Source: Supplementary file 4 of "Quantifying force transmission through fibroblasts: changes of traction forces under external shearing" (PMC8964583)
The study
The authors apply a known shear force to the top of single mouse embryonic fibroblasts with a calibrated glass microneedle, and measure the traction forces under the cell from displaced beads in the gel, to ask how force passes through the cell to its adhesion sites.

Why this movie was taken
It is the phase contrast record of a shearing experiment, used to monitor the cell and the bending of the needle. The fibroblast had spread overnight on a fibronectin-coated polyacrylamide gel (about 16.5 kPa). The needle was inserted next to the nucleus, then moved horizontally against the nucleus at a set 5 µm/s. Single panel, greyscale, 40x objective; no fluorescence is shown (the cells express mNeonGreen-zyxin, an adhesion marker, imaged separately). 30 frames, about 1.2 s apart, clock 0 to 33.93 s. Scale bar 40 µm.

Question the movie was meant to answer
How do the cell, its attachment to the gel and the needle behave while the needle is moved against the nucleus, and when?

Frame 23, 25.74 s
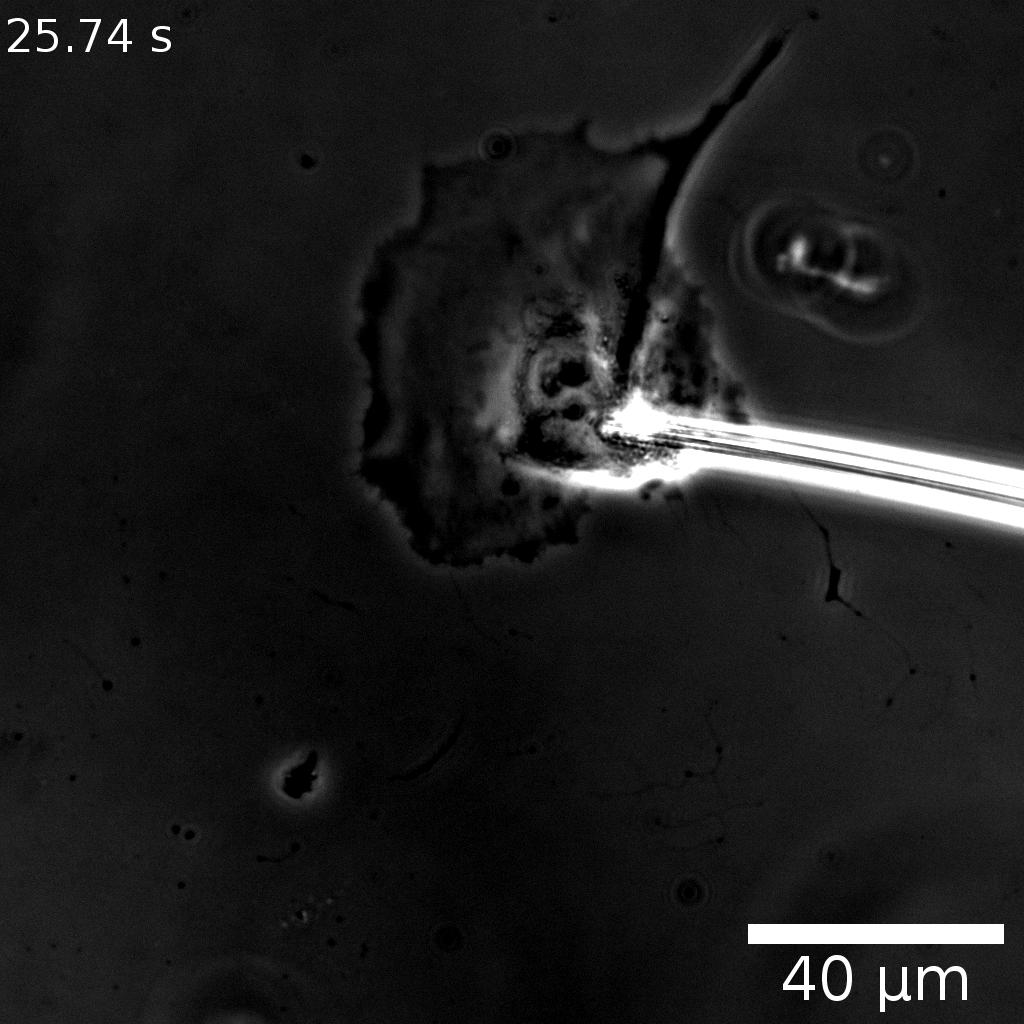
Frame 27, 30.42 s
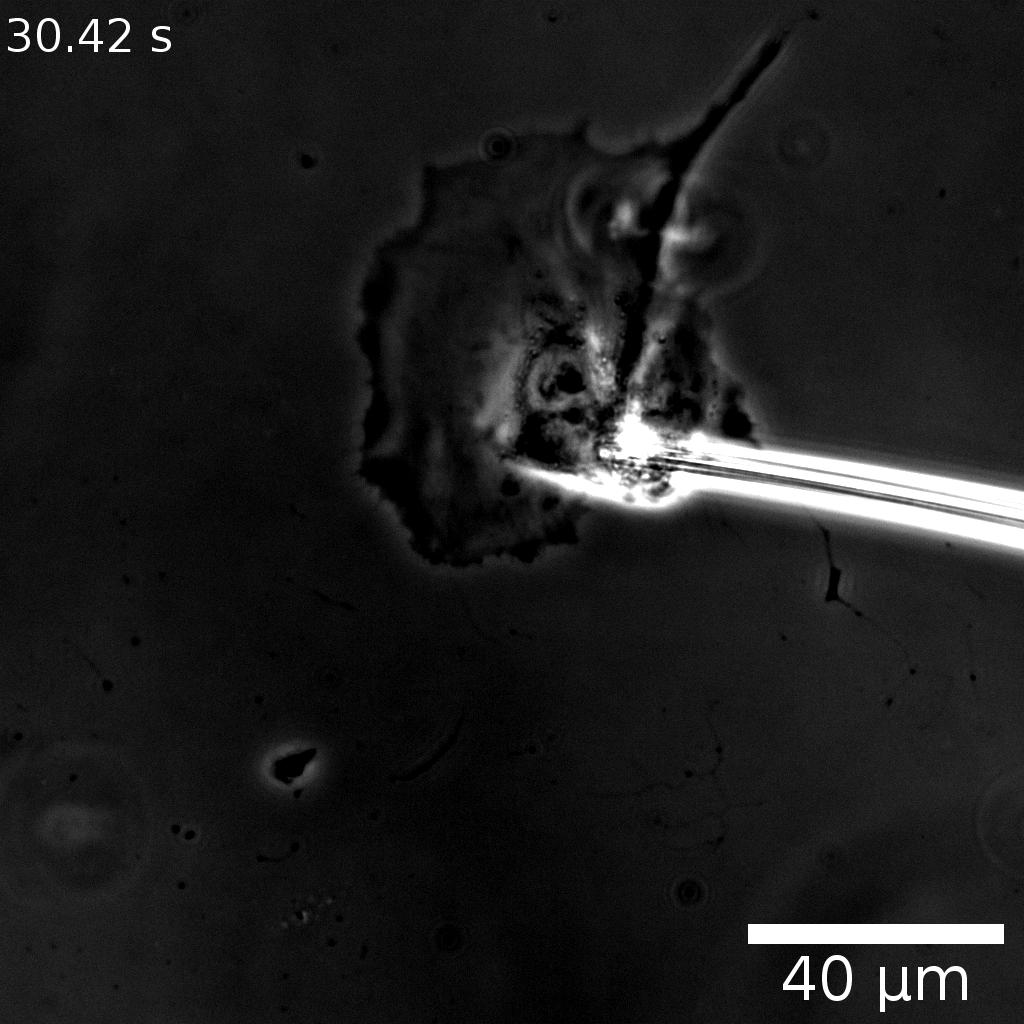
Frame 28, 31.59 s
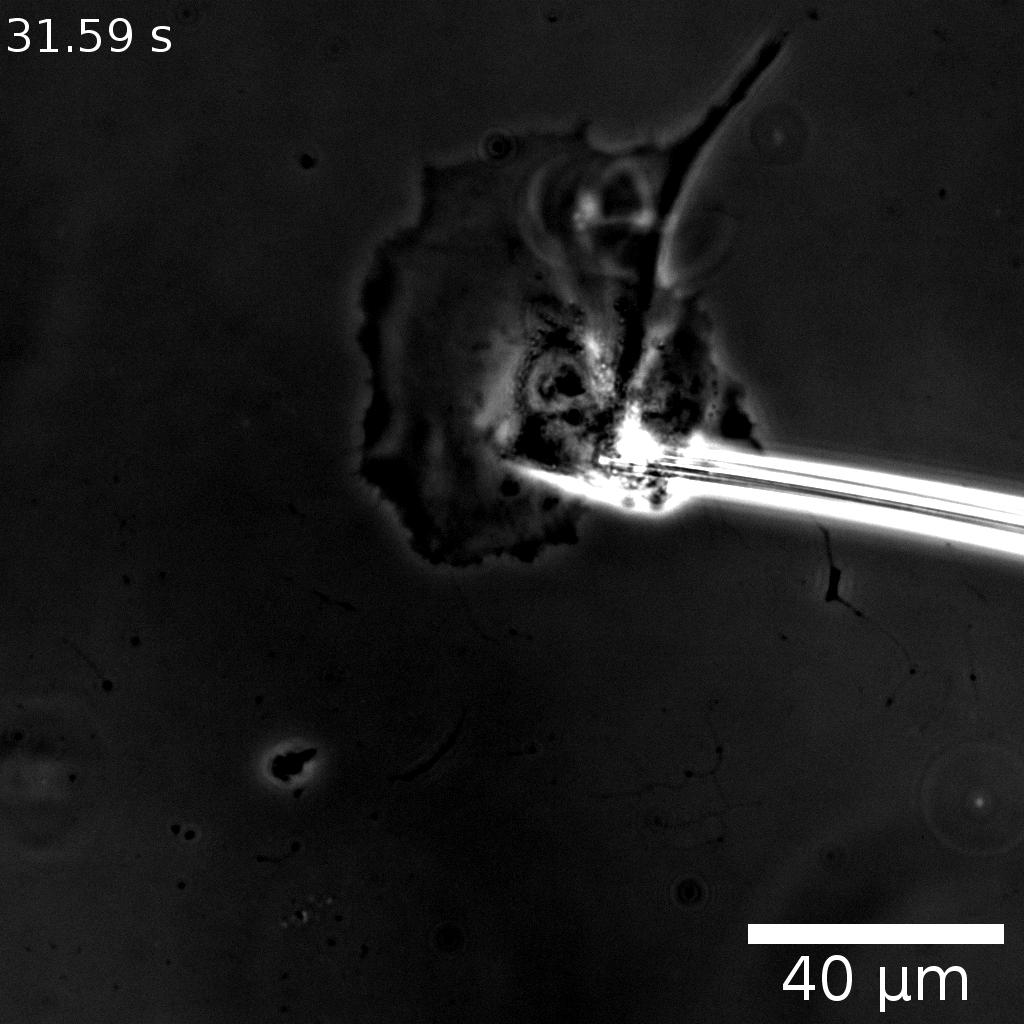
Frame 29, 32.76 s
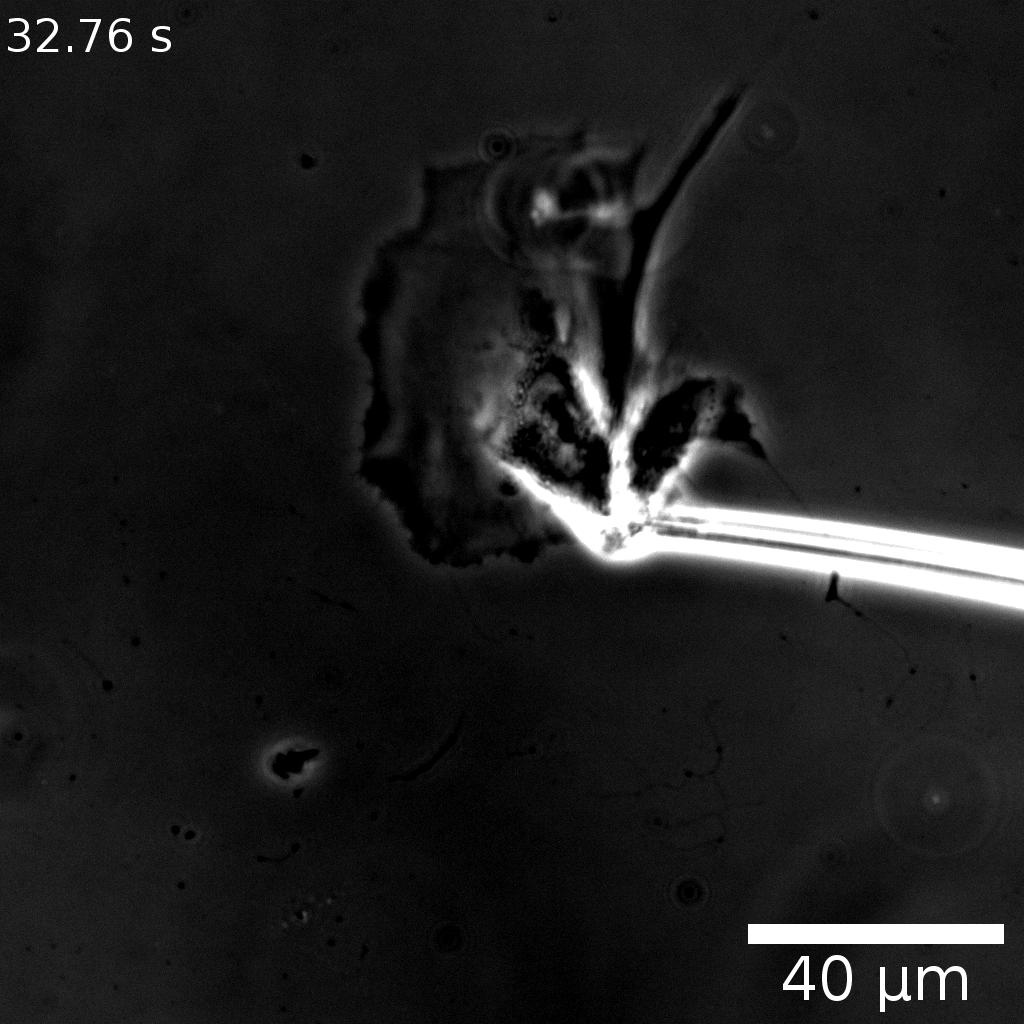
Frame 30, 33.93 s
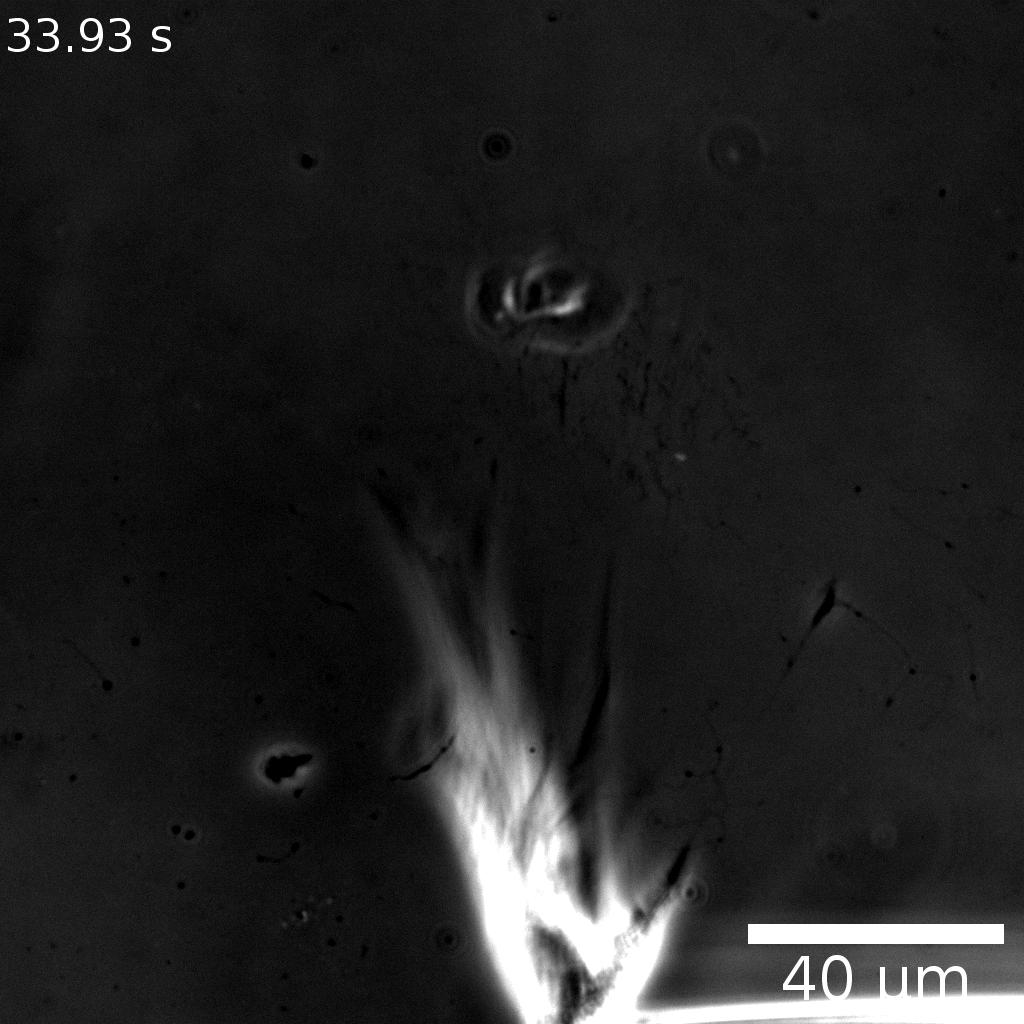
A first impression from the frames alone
The cell keeps yielding at an unchanged pace after the needle drive apparently stops. Seen: near 24.6 s the outer shaft drops to about half its speed, while the tip keeps its earlier pace of just under 1 µm/s until 31.59 s and shows no clear slowing. Known: a mainly elastic body should stop when the drive stops, and many cells creep with a rate that falls over time. Inference: by then the cell is flowing or failing internally at nearly constant load, so this would be a secondary creep stage before rupture. It may mean a yield load was reached before 24.6 s, which tip speed alone does not reveal. The window is only about seven frames, so a weak slowing could be missed.

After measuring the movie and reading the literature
Cell keeps giving way after needle drive stops
In one filmed fibroblast, the motor pushing the needle appears to have stopped about seven seconds before the cell tore off the gel, yet the bent needle kept moving through the cell at nearly the same speed, so the needle force plotted in the paper after that moment is probably too high.

Not testable here: the manipulator log, the beads of this cell, and repeats at other loads. What follows rests on one cell and one event.

A bent needle records whether its base is moving. While the base is driven, shaft far from the tip outruns shaft near it, so the shaft rotates forward. If the base stops while the cell keeps giving way, the needle recoils and rotation reverses.

That is seen. In 20 of 20 intervals after start-up the shaft rotated forward at 8.9 +/- 0.6 mrad/s; from frame 22 (24.57 s) it turned back in 6 of 6, at about 1 mrad/s, and shaft speed fell in one step. A second tracker agrees in sign but gives larger values. A beam estimate puts the base at 0 to 0.5 µm/s afterwards, against 5 before. That the drive stopped, or nearly so, is inferred.

The tip went on at 0.76-0.91 µm/s. A patch beside it slowed by up to a quarter, then sped up, so 'unchanged pace' is only approximate. The tip advanced 5.9 µm, about 6% of the stored bending, so load was nearly constant. A purely elastic cell would have halted. Creep or progressive failure is supported; a formal secondary stage and a yield load are untested. A landmark beside the tip moved only 1.1 µm, so the needle may be passing the nucleus.

Recoil at detachment was 88.9 µm, against 94.6 predicted for a stop and 126-130 for continued driving; movie 1 recovered 77 of 85-87.5. Cell drag could shorten recoil, so this is support, not proof.

The movie is the cell of Fig. 7. Its needle force comes from elapsed time multiplied by set speed, so it cannot register a stop, and climbs to about 700 nN. Bead-derived traction stops rising at about 24 s and falls to about 490 nN. With a stop the same formula gives 540, then 508 nN. Against this: traction starts 110 nN too high, it falls about twice as much as the modelled load, and movie 1's cell also shows traction below needle force without a clear stop. The mismatch alone is therefore weak evidence.

The paper reads the pre-rupture unloading of patches 2 and 3 as extended rupture. Needle unloading may explain part, not all.

Neither of 2 other phase movies showed a hold, but both ended too early to test one. Creep of loaded cells is known, as is delayed failure of gels. What remains new is the unreported stop and a probably overstated force in one plot.

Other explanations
1. Drive continued and cell or needle slipped: 0.05. Slips seen in movies 1 and 3 speed the tip up while rotation keeps the drive direction; here rotation reverses and the tip does not jump; recoil is also about 30% short of the continued-drive value. 2. Drive slowed to a residual (up to about 0.5 µm/s) rather than stopped: about 0.2, within the favoured reading. 3. Optical or tracking artefact: <0.02; two trackers, still background. 4. Formal secondary creep after a yield load: 0.3; the minimum followed by a rise fits, but six intervals cannot separate it from power-law creep plus damage, and no yield point was measured. 5. Needle cutting through or sliding past the nucleus, with adhesions losing load in parallel: about 0.6, can overlap with 4; landmark moves 1.1 µm while tip moves 5.9 µm, and Fig. 7F patches 2+3 unload. 6. Purely elastic cell: rejected if the drive stopped, since load falls while the tip advances.

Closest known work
Nearest opened: PMC8964583 (source; same cell; plots the traction plateau and patch unloading, but not the stop, hold or creep). PMC11935143 (opened, passages): adherent cells pushed by beads under acoustic force show power-law to linear, viscous-like creep with a plastic part; same kind of yielding, but beads on the membrane rather than a needle, and no detachment in the passages read. PMC10933735 (opened, passages): gel model under constant stress, with falling, minimum and accelerating creep to failure; not cells. PMC4094514 (opened, passages): fibroblasts detach piecewise under flow; no single-cell needle load. PMC7029884 (not opened; abstract only): power-law rheology of cells. Left as new: the hold in this one movie and the probable error in Fig. 7E; nine searches found no report of either.

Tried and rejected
Raw edge-based shaft centres: some columns jump when the floating particle or cell halo merges with the needle, so a contiguous-band and a cross-correlation tracker were used. Cross-correlation fails on 28->29 and on one movie 3 interval (search limit 3.34); ignored. Tip template fails on 28->29. Two false background shifts (20 and 225 px) in one patch are contradicted by the other. One rim column (x=660) jumps 2.2 µm/s when structures merge and was not used. A fixed travel limit near 120 µm as the cause of the stop is only a guess. A bead-level test was not possible: movie 2 seems to belong to the cell of movie 1. The spring constant used (5.37 nN/µm) was scaled to the published 697 nN, not measured; the example in Fig. 1C is 8.1 mN/m and the paper recalibrated each needle.

